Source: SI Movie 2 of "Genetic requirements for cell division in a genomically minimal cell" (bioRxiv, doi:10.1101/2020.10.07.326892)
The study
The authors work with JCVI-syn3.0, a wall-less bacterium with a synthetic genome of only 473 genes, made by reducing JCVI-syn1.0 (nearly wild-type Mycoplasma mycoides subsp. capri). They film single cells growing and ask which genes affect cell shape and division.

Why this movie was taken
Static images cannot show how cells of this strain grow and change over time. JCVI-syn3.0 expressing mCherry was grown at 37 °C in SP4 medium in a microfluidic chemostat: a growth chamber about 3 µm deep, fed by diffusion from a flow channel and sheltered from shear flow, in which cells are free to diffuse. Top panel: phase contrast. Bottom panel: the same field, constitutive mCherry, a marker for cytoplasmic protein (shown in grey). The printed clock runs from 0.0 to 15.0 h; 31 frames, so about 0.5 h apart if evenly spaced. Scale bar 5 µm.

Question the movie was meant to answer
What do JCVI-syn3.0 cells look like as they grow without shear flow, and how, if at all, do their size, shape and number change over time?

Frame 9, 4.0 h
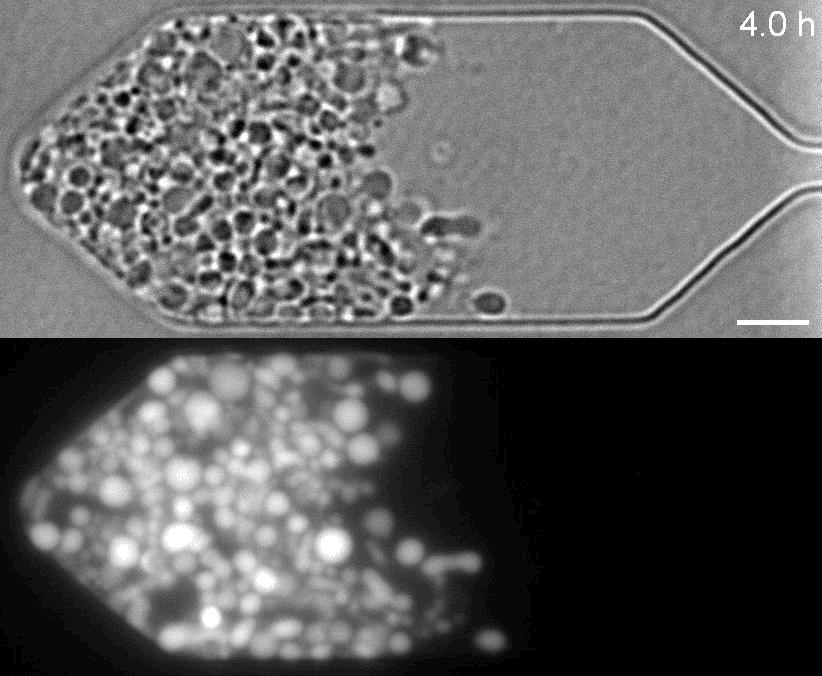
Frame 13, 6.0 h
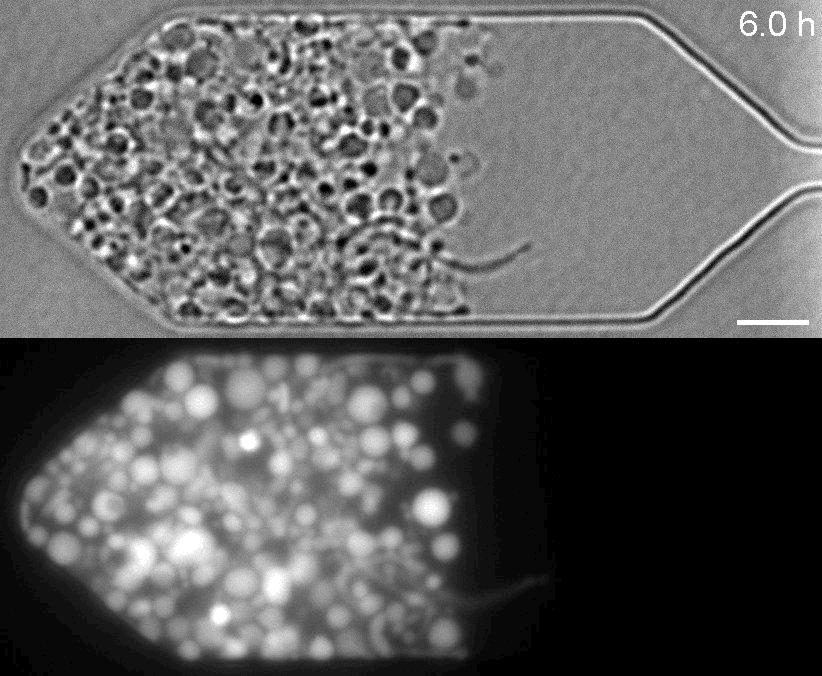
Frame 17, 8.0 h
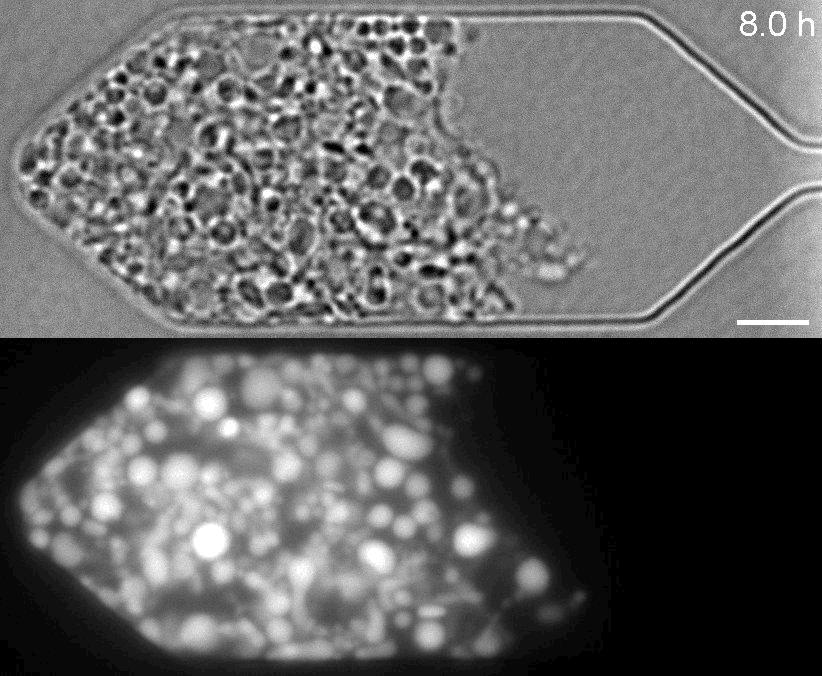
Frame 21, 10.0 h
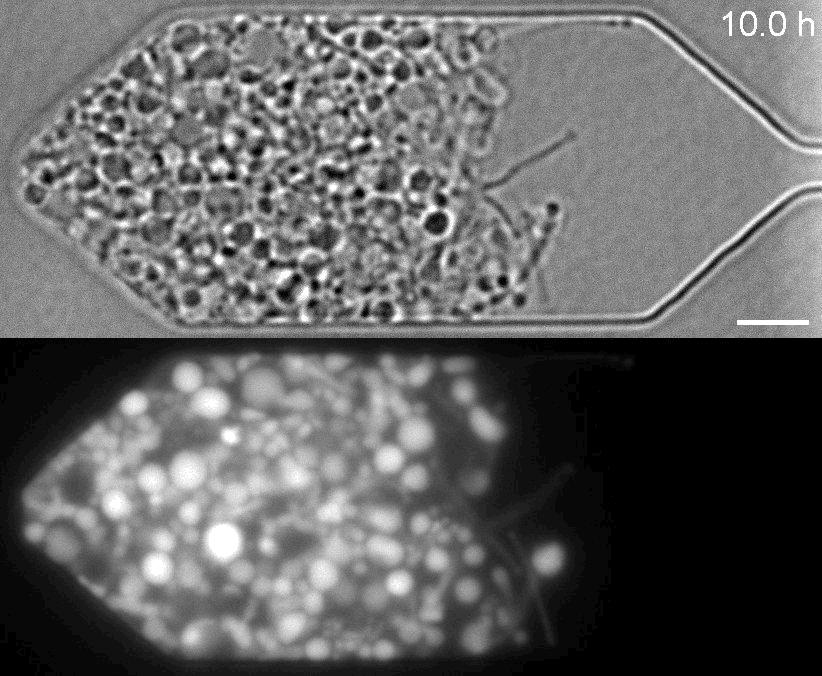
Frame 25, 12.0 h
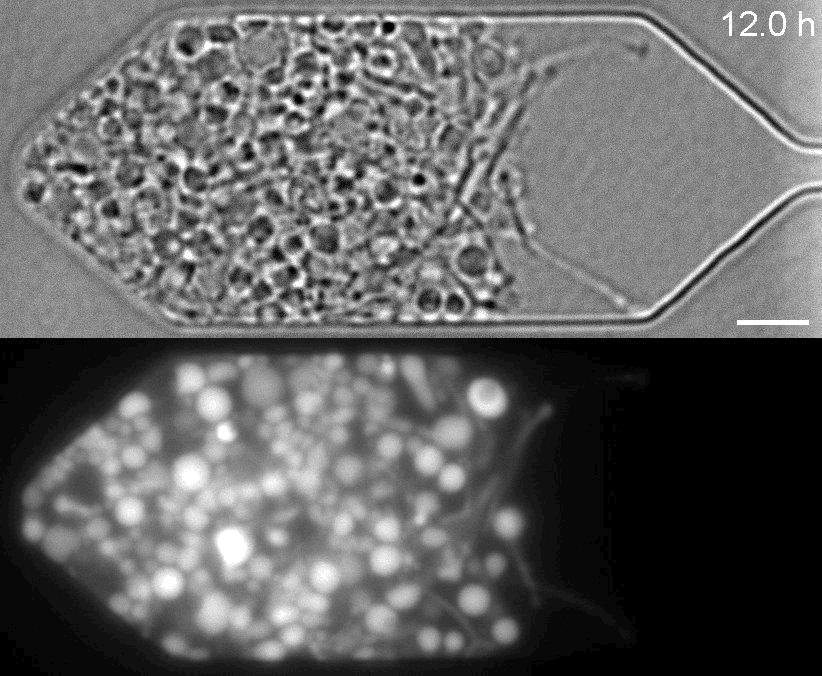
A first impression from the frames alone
A trackable large cell alternates between round and elongated for about 11 h without clear net growth or division. A cell about 2.4 µm wide stays beside what looks like the same round neighbour from about 4.0 to 15.0 h. It is round at 4.0-5.0 h, oval at 5.5 h, round at 6.0-6.5 h, then egg- to teardrop-shaped and rod-like at 7.0-9.0 h. It is round again at 10.0-11.5 h, irregular with a tail or oval at 12.0-12.5 h, round at 13.0-14.5 h, and apparently stretched at 15.0 h. Elongated states recur roughly every 3 h, and each time it returns to a similar size. The notes describe only the 7-10 h part and the last stretch. Inference: these could be failed division attempts, or episodes in which it sheds small pieces, since its size is not obviously increasing over a period longer than several reported doubling times. Squeezing by neighbours is the main alternative, and about four events cannot establish a period.

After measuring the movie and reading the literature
Large minimal cell stretches, then rounds up again
In a crowded chamber, one large wall-less minimal cell stretched to about twice as long as wide and rounded up again without visibly dividing or getting bigger, but the whole colony was hardly growing by then and the film cannot show whether this was a failed division or a soft cell being pushed about.

What this film cannot settle comes first: the cause. Tests for squeezing were negative or insensitive, and there is no DNA label, membrane label or fast imaging of this cell. What follows rests on one tracked cell in one movie, plus one less secure cell.

JCVI-syn3.0 has no cell wall and does not retain ftsZ or sepF. The first reader picked one large cell and suggested failed divisions. I outlined it in 22 frames, and its round companion in 23.

The shape change is real. The cell is round at 4-5 h, oval in one frame at 5.5 h, round at 6-6.5 h, then elongates to twice as long as wide at 8.5-9 h and is round again at 10 h. A weak oval follows at 12.5 h. The companion never exceeds an aspect ratio of 1.16, which sets the noise. The stretch claimed at 15 h is not established: the object there is dimmer, diffuse and may be another cell. No 3 h rhythm survives.

It is not a tumbling rod: the round state is wider than the rod, and the rod is longer than the 3 µm chamber is deep. Estimated volume agrees between states within about 16%, and the rod needs only about 7% more surface than a sphere of its volume. Against unchanged content, total mCherry reads higher in the rod frames; crowding may explain this but was not excluded.

A second candidate about 9-11 µm away elongates at 5-5.5, 7.5-8 and 9-10.5 h and is round at other times to 15 h. Its area jumps between 5.5 and 6.5 h, so its identity there is uncertain, and its narrow rods imply a smaller volume than its round state, so constant volume is not shown for it.

The absence of growth is not peculiar to this cell. The companion does not grow, and colony area behind it rises about 2.5% per hour, far below the 23% implied by a 3 h doubling (established figure, not read here). Missed doublings therefore do not argue for failed division. Why the colony grows slowly is unknown.

Passive deformation is my best guess at 45%, by inference from small excess area and crowding. Neighbour brightness, companion distance and alignment gave it no support. No constriction is evident by eye.

The source paper already says of this movie that cells show dynamic morphological transitions, and calls them intrinsic; it does not describe reversal at constant size, and Fig 3B skips the main episode. Reversible shape change in wall-deficient cells is known in kind (PMC11589767). What is left as new is one measured trace.

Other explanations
Failed division or extrusion-and-retraction (about 20%). For: the strain does not retain ftsZ/sepF and the paper reports no scission of filaments. Against: no clear constriction by eye (not measured), no growth between episodes, no period. DNA test cannot be run.
Membrane-area or osmotic slack, then loss (about 10%). For: only about 7% excess area is needed. Against: volume scatter (about 16%) exceeds the effect; no membrane label.
Identity swap or fusion (about 15%). For: 0.5 h sampling, higher mCherry in rod frames. Against: steady pairing.
Shedding of small pieces (within the remaining 10%): not excluded. The fall at 10.0-10.5 h (7.75 to 6.3 to 4.9 µm³) is reversed by 11.0-11.5 h (6.8, 7.5), so it looks like focus or segmentation error.
Rigid rod turning on end: excluded by width and chamber depth.

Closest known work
Nearest opened: PMC11589767 (passages): E. coli L-forms; ΔminC ΔslmA cells begin to deform into ovals and divide, then seem to return to an ameba-like shape. Same: wall-deficient cells reversing a shape change. Differs: species, regrowing septal wall, FtsZ-dependent.
Abstract openings only: PMC4244569, L-forms proliferate by blebbing and tubulation, not reversal; PMC7756778, vesicles reversibly deformed to cigar shapes in a trap, passive, no cell; PMC9961397, simulated growing vesicles as an L-form model.
LEFT AS NEW: only a measured sphere-to-rod-to-sphere trace for one JCVI-syn3.0 cell (plus one less secure) without net growth.

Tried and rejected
A 3 h rhythm: no autocorrelation peak. Synchrony with the second cell: r=0.22, 5 of 20 circular shifts as high. Common elongation axis: intervals include zero in every zone (1229 blobs from all frames; zones use frames 9-31). Flank-brightness squeeze test: null, with no positive control, so it does not rule squeezing out. Surface values from pixel profiles were unstable (outliers to 43 µm²), so only the spherocylinder estimate is used. SI Movie 3: a round cell looks round for 30 s by eye, not measured. The front cell's apparent dumbbell-two-one sequence (frames 26-28) was not pursued: identity unsafe.

